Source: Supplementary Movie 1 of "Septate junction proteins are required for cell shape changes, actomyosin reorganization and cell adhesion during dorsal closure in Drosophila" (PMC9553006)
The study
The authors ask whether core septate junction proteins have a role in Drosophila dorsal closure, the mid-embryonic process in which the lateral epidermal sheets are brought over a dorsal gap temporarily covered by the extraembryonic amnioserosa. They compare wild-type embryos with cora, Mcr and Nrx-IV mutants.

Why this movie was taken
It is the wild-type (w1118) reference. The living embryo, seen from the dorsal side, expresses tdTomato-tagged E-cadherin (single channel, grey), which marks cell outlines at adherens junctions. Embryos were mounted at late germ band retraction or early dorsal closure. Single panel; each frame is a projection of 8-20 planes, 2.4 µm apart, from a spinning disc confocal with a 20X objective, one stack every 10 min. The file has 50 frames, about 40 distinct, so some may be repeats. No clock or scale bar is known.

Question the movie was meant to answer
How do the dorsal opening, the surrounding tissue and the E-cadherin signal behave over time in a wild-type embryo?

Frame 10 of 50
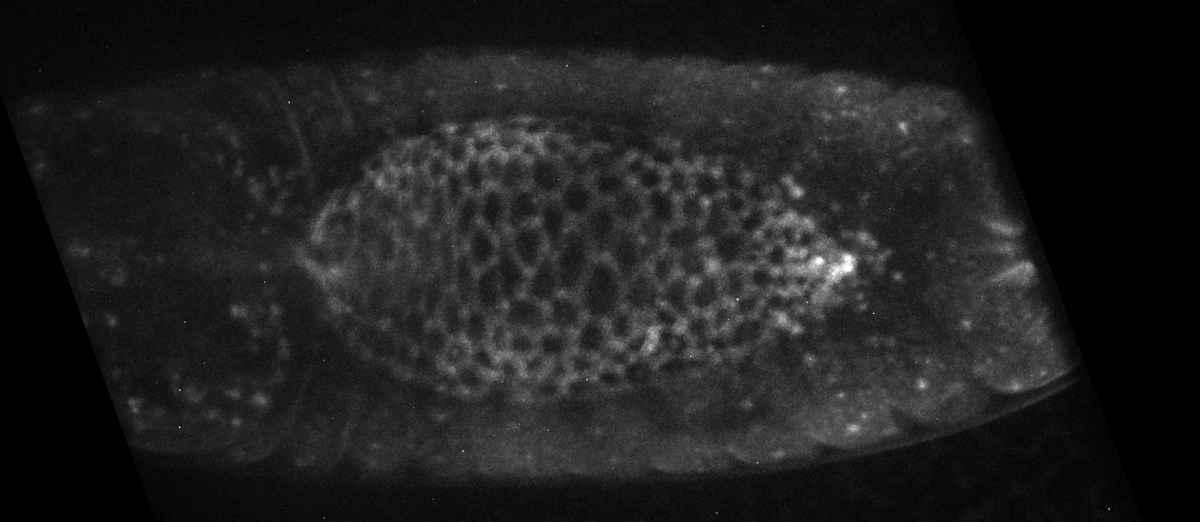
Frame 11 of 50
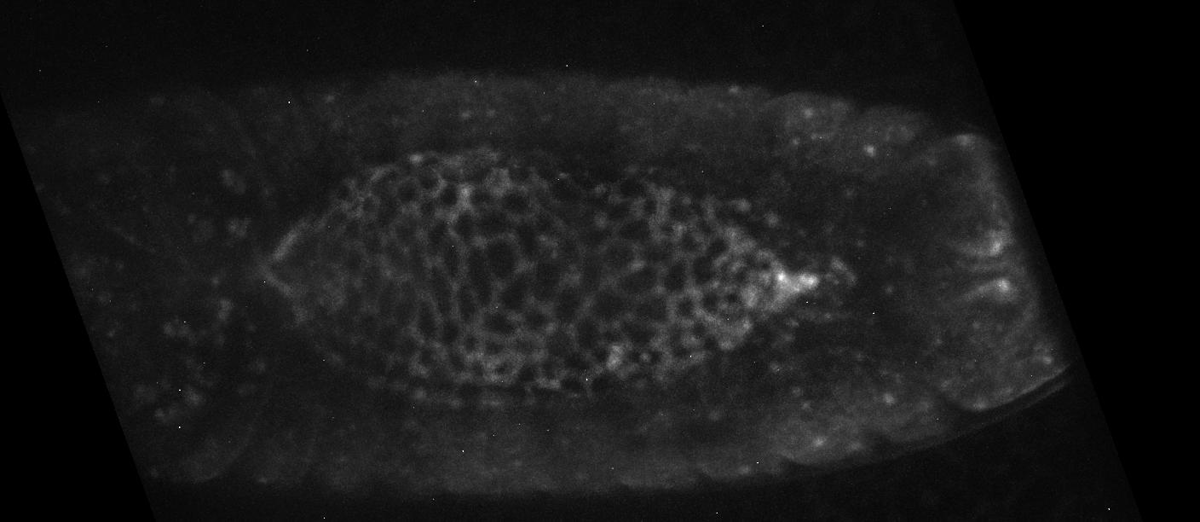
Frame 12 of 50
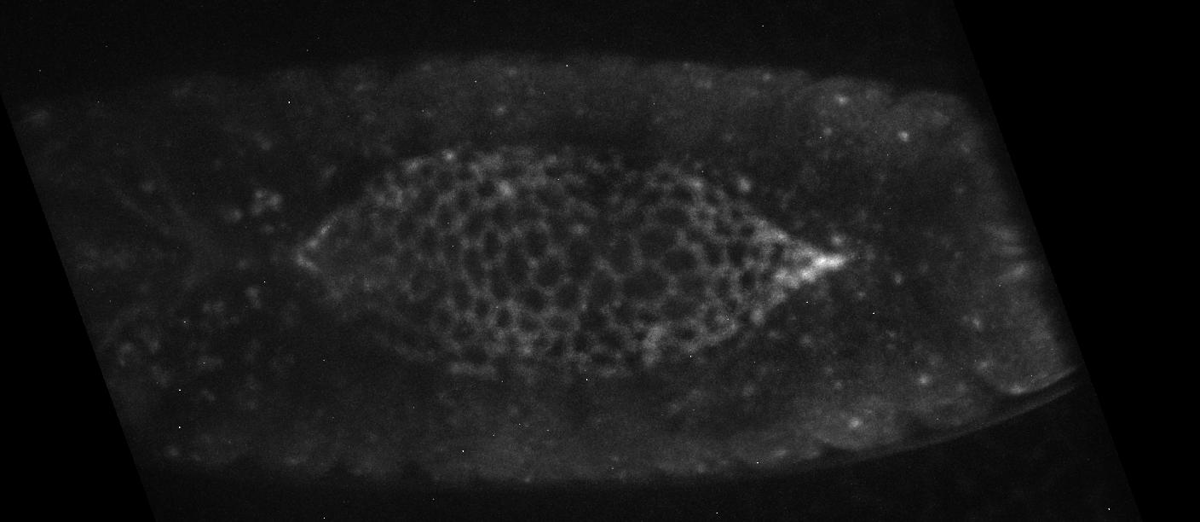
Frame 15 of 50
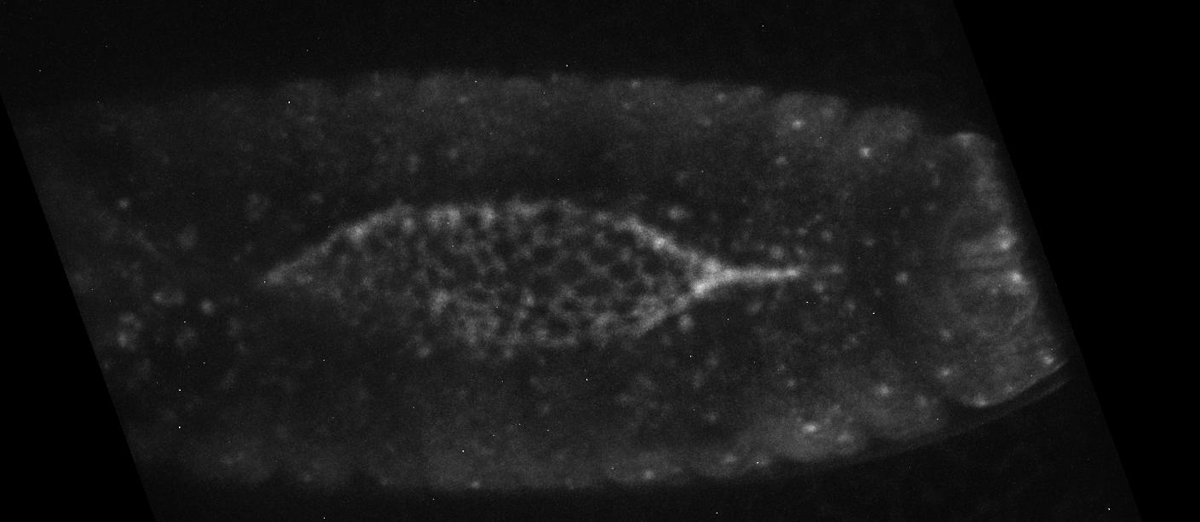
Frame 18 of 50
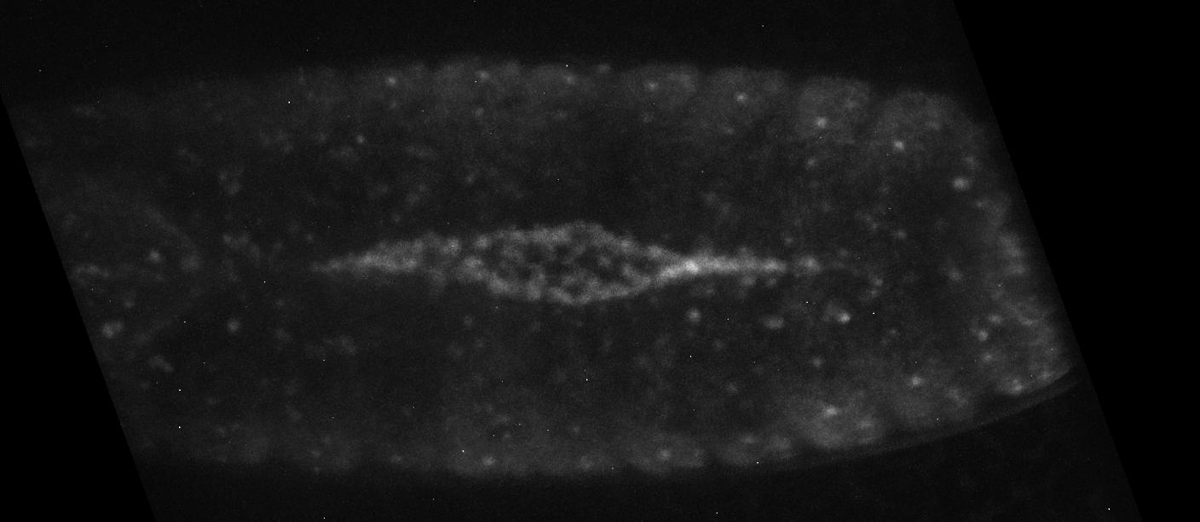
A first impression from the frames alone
Rounded bodies fringe the posterior rim as it sharpens, then lie singly beside the fork. Seen: a fringe of cell-like granules appears outside the posterior rim and behind the canthus by frames 9-11. By frames 15-17 isolated round bodies lie on both sides of the fork, including an approximately symmetrical pair. This fringe is prominent around the posterior end. Inference: posterior amnioserosa cells may delaminate locally and end up beneath the advancing epidermis, so shedding may help the posterior corner lead closure. Alternatives are recruited macrophages or paired internal cells visible through the projection.

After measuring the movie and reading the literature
Round bodies gather behind the rear closure corner
As one normal fly embryo's back closes, small bright bodies become more crowded behind the rear corner of the opening than the front one; they are most likely remains of dying cells of the covering tissue, whose shedding at that corner is already published, but their identity and any help they give to closure are untested here.

During dorsal closure the epidermis is drawn over the amnioserosa, a temporary covering tissue that dies when its work is done. The first reader saw rounded bodies fringing the posterior rim and later lying beside the fork, and suggested that shed amnioserosa cells help that corner lead. The tests that would settle this (lineage marking, depth, caspase and macrophage markers, blocked apoptosis) cannot be run on these projections.

The bodies are real. They appear at frame 9 and crowd the posterior tip at frame 10. In the one wild-type embryo, density near the posterior rim rises from 2.7 to 10.4 per 10,000 px between frames 7 and 10, and exceeds the anterior rim in 7 of 7 frames counted from frame 10. The brightness step comes later. The contrast is not absolute: the anterior rim also rises, from 2.4 to 4.9, many bodies lie further forward over the head, and some bodies counted at frame 10 may still be attached tissue. The near-symmetrical pair was followed over seven frames. Its separation is steady only in frames 12-14, at 128-130 px, while the rim narrows past it; later it falls to 101-109 px.

What they are is inferred. They begin in contact with the posterior amnioserosa, where delamination, early caspase activity and fragmentation of ingressed cells are published. Cell remains are the best reading, about 55%. Against it, no body was traced to a cell, and that paper also reports many anterior delaminations, which do not show as an anterior excess here. Macrophages are the main rival, about 28%, and may carry the remains. Motion does not exclude them: registered matching is good in two of four intervals and near chance in the last.

A mechanical role is untested, and the evidence is mixed. The tip looks pointed before the fringe peaks. cora narrows its tip with density of only 1.5-2.5, and Nrx-IV gains bodies between frames 19 and 21 without narrowing, though its last count probably includes attached tissue. Yet Mcr narrows as its density rises, and so does Nrx-IV over the whole series. A posterior rise occurs in 2 of 3 mutant movies, one embryo each; the Mcr rise straddles a brightness step and the cora field is cut.

The source paper shows such spots unmarked in the live-imaging figures 1, 5 and 7 and mentions delamination as background. This is a true observation of a mostly known event. Only the persistence of bodies beside the fork might be new, and it rests on one embryo.

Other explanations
1. Macrophages at the posterior corner, with or without tdTomato-rich corpses. About 28%. For: similar bodies over the head from frame 1; macrophages concentrate fluorescent corpses (PMC7262594). Posterior bodies match to a median of 4.0 and 4.5 px in 2 of 4 intervals (12-13, 13-14), but 6.9 and 15.6 px in 16-17 and 17-18, the last within reach of chance (5th percentile 16.9), so motion does not exclude macrophages. Head bodies, unregistered: 10.4, 9.5, 8.6, 6.3 px. Overlaps with the preferred reading.
2. Pre-existing paired internal cells (for example heart or gut-associated) shown by projection. About 12%. For: near symmetry, no depth. Against: an irregular cluster at the tip and no regular row along the flanks by eye.
3. Epidermal E-cadherin spots. About 4%. They exist and served as landmarks, but relative to their mean the upper body moved -31, +21 px and the lower -40, +2 px from frame 12 to 17.
4. Display, focus or splice artefact. About 1%. The wild-type rise precedes the brightness step; the Mcr rise does not.

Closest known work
PMC12402285 (opened), the nearest: delaminations mostly in the anterior half and at the posterior canthi, early caspase activity in the most posterior cells, fragmentation after ingression, and earlier work in which changing apoptosis speeds or slows closure. Same tissue, place and idea. Left as new, if it holds: only that bodies remain beside the fork after the epidermal edge has passed; the passages read do not follow them there.
PMC7262594 (opened): corpses concentrate a fluorescent label inside embryonic macrophages. Similar bodies; ventral side, mCherry.
PMC9553006 (opened): the source; shows but does not discuss the bodies.
PMC8411571 (opened): nothing relevant in the passages found.

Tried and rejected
An automatic amnioserosa mask missed the faint anterior part and its counts did not print, so it was dropped for hand outlines. "The bodies stay put" was narrowed to one pair in frames 12-14, because separation then falls to 101-109 px and matching worsens by frames 17-18. "The fringe drives sharpening" was rejected as untested, with mixed evidence across three mutants. "cora lacks the fringe because of genotype" was not claimed: one embryo, cut field. A purely posterior phenomenon was not claimed: counts rise modestly elsewhere at frame 10 and head bodies are abundant. Literature searches returned few relevant papers; the older delamination studies were reached only through PMC12402285.

